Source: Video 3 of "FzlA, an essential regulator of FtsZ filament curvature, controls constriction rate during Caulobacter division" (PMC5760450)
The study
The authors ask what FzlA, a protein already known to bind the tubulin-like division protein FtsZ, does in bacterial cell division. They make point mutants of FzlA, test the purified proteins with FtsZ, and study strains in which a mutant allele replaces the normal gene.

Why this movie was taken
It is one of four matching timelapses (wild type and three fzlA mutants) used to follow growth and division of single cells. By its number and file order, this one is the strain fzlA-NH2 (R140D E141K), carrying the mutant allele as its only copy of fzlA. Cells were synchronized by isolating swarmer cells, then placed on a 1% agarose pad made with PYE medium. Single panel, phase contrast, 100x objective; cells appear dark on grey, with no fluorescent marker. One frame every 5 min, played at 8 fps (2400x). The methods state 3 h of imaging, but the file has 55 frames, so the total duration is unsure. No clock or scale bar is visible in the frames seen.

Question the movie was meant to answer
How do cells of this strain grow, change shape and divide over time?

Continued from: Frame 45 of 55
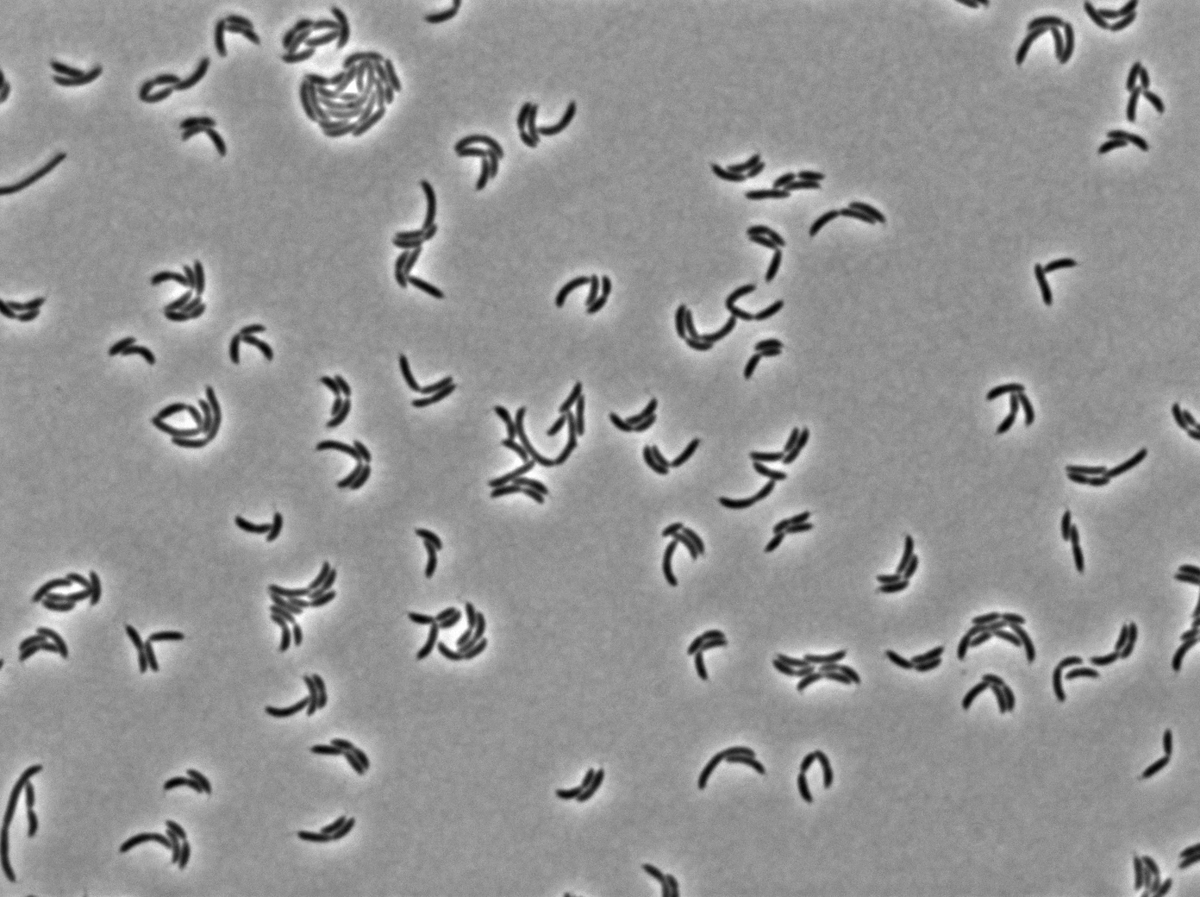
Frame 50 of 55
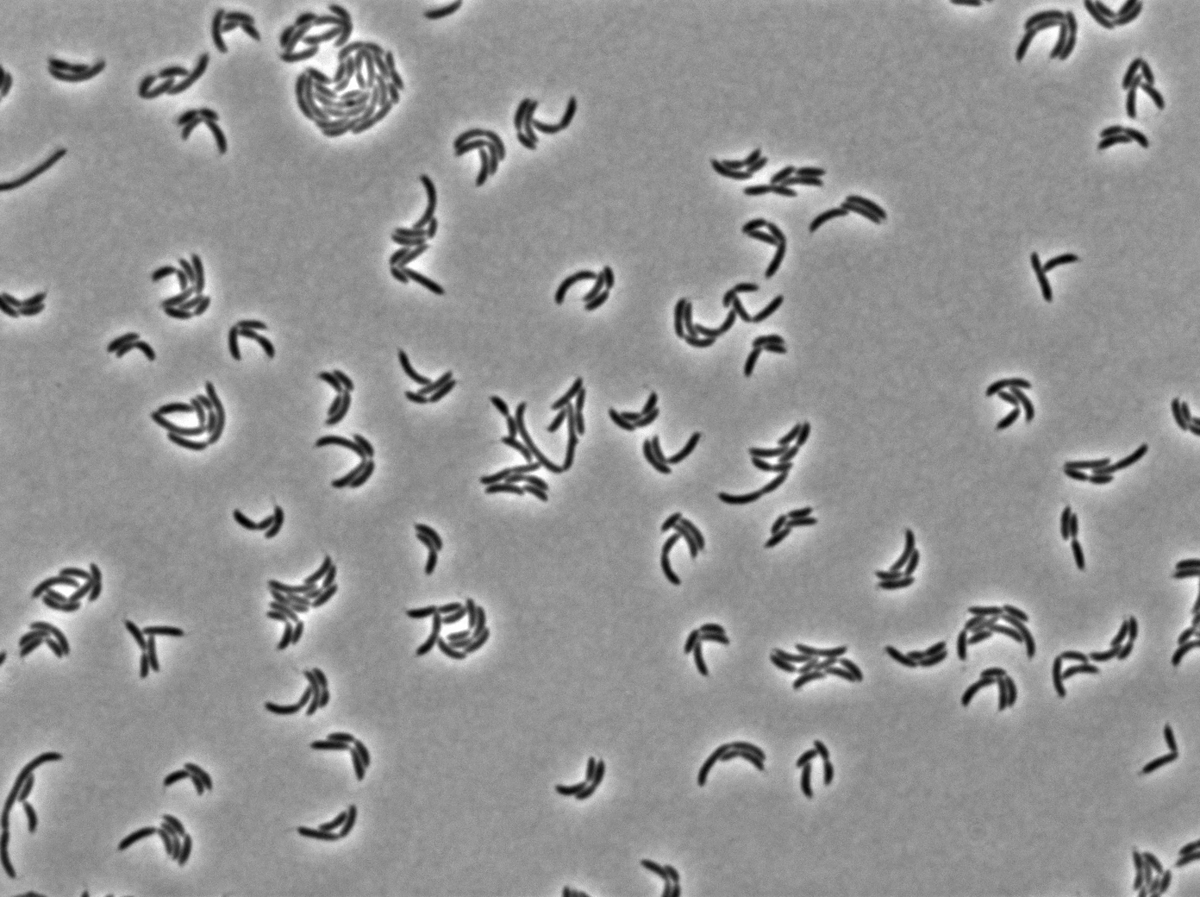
Second-round septation now finishes in some daughters between about 220 and 245 minutes, so cells with mutant FzlA can repeat the whole division cycle. In the chain of curved cells right of centre, though, a C-shaped body is only now completing its first division. Its halves had stayed end to end since a waist formed at the bend around 120 minutes, and within about two frames they slip into a T. Its lower half already carries a second waist, so the next constriction began before the first link visibly gave way. As in other families, slow constriction seems to end in abrupt mechanical release, probably when the last envelope link breaks under the push of elongation; friction holding already parted halves together could also delay the slip.

The L-shaped pair on the right has also slipped past its corner into a T, which supports the earlier reading that its septum was cut. The short cell near the lower right edge folds more sharply but still meets at its apex, so separation remains uncertain.

The very long cell at the lower left now narrows at one point along its length, and its shorter sister has broken into two. Extreme length therefore probably reflects delayed division there, not permanent failure. The long cell at the left edge still shows no clear waist.

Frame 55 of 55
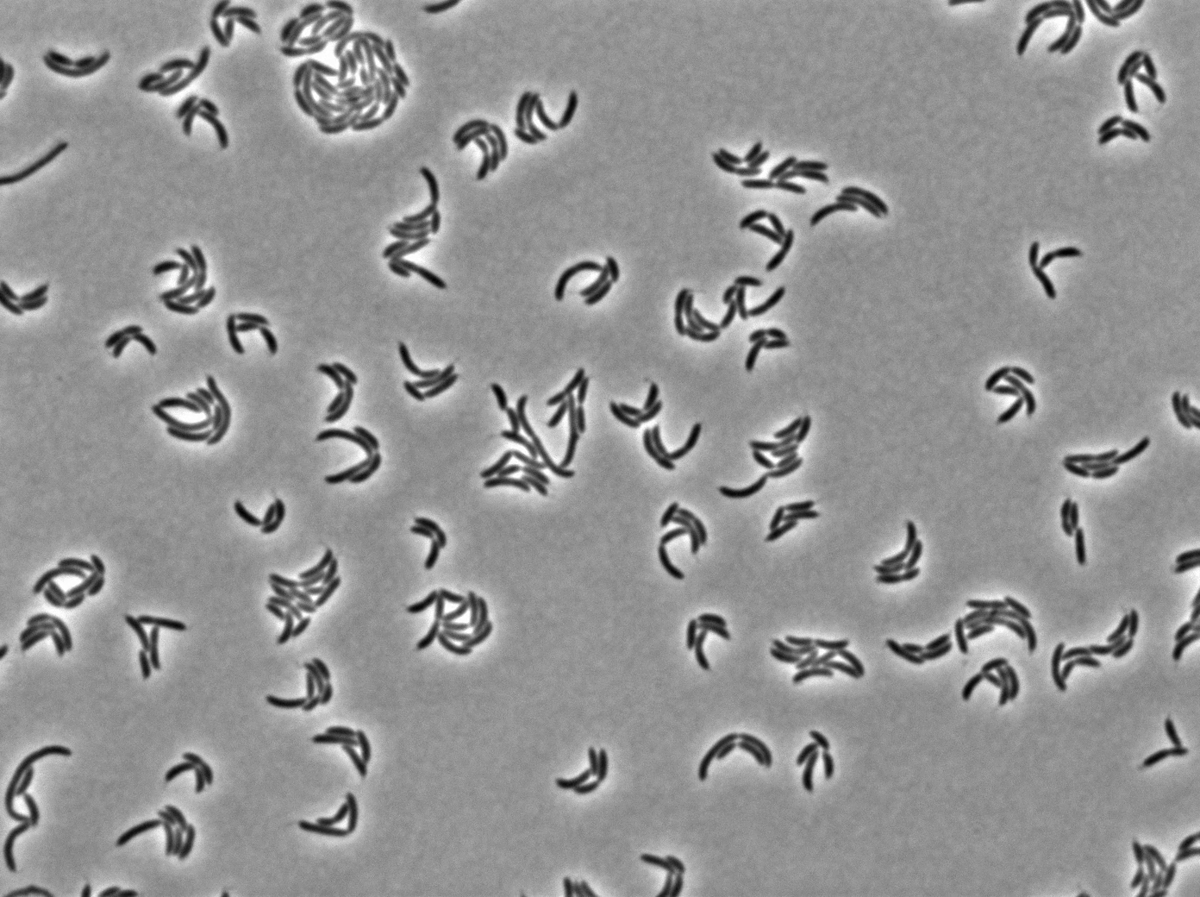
Second-round septation keeps adding daughters, so most families end the movie as three or four cells, although timing still varies between lineages. The long curved sister right of centre, and another just below and left of it, fold at waists that have deepened over about 25 minutes, but their halves still meet at the fold, so I would not call them divided. In the late C-shaped family the upper half splits, and its pieces begin to move apart.

The late first-round cell near the lower right edge has finally gone from a V to a T, so its septum is cut. It held the V for about 40 minutes first, probably hinging on a thin bridge, though friction could also delay sliding after the cut.

The very long cell at the lower left buckles progressively into an S, kinking where it had narrowed. Continued elongation probably folds it at a weak division site, but separation is not certain. The long cell at the left edge stays smooth, its visible part only slightly longer than at the start.

Mutant FzlA thus supports repeated division without general filamentation. Against the matching wild-type movie the families are fewer-celled and the cells longer and thinner, as expected from slower growth and, especially, slower constriction.

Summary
*Caulobacter* divides when FtsZ assembles near midcell and directs inward wall synthesis. FzlA binds FtsZ filaments and is described as a constriction regulator (PMC8262945); here only R140D E141K FzlA is present. The mostly short, smooth crescents elongated at nearly constant width, keeping their curvature. Shallow waists were clear in about a fifth of isolated cells by 70 min and in three quarters by 105 min. Between about 105 and 175 min most cells separated, and sisters slid into T, V or side-by-side arrangements, probably because continued elongation pushed them past each other once the envelope link broke. Second-round waists appeared in the earliest families by about 175 min, usually in the longer sister, as expected from unequal stalked and swarmer cell cycles, although no stalks were resolved. By 270 min most families had three or four cells. A few lineages stayed late, and one very long cell bent into an S. Times assume 5-min frames, as the movie legend states, though this span exceeds the 3 h in the methods.

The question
Cells of this strain elongate, keep their crescent shape, constrict near midcell, separate and usually divide again without general filamentation. Frames 1 to 15 show elongation and first waists, frames 22 to 36 constriction, first separations and the earliest second waists, and frames 41 to 55 further second divisions. Compared with the matching wild-type movie, these cells start about 12% longer and somewhat thinner, double their area more slowly (about 127 against 108 min), and show first waists a little later (median about 80 against 65 min). The largest difference is in constriction. A waist took about 40 min to go from barely detectable to half depth, against about 23 min in wild type and 25 min in each of the other two mutant movies. This slowing exceeds the growth difference, so mutant FzlA probably slows constriction itself and lets cells grow longer before they divide. Waist depth is judged from phase darkness, there is one movie per strain, and phase contrast cannot date FtsZ assembly or cytoplasmic closure.

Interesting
1. Constriction is slow, but daughters often slip into a T within one or two frames and then slide gradually. One C-shaped cell stayed end to end for about 100 min after its waist formed, and one half began its next constriction before they slipped. The last envelope link may break mechanically under elongation. I am confident of the abrupt onset, less so of its cause. Faster imaging with membrane dye and cytoplasmic photobleaching would separate closure, breakage and friction-limited sliding.

2. The very long cell at the lower left kept growing, narrowed late and buckled into an S. Its division site may be weak or misplaced, or it may hold several sites. This is one cell, so confidence is low. Fluorescent FtsZ and MipZ, with a DNA stain, would show whether assembly, placement or constriction failed. The long cell at the left edge is a different case: its visible part grew only about 13% in area in the whole movie, so it may be arrested, or growing and dividing outside the field.

3. One sister commonly divides before the other, suggesting that asymmetric fate survives this mutation. I am moderately sure of the asynchrony, not of sister identity. Stalk and replication-origin markers, tracked by lineage, would test it.

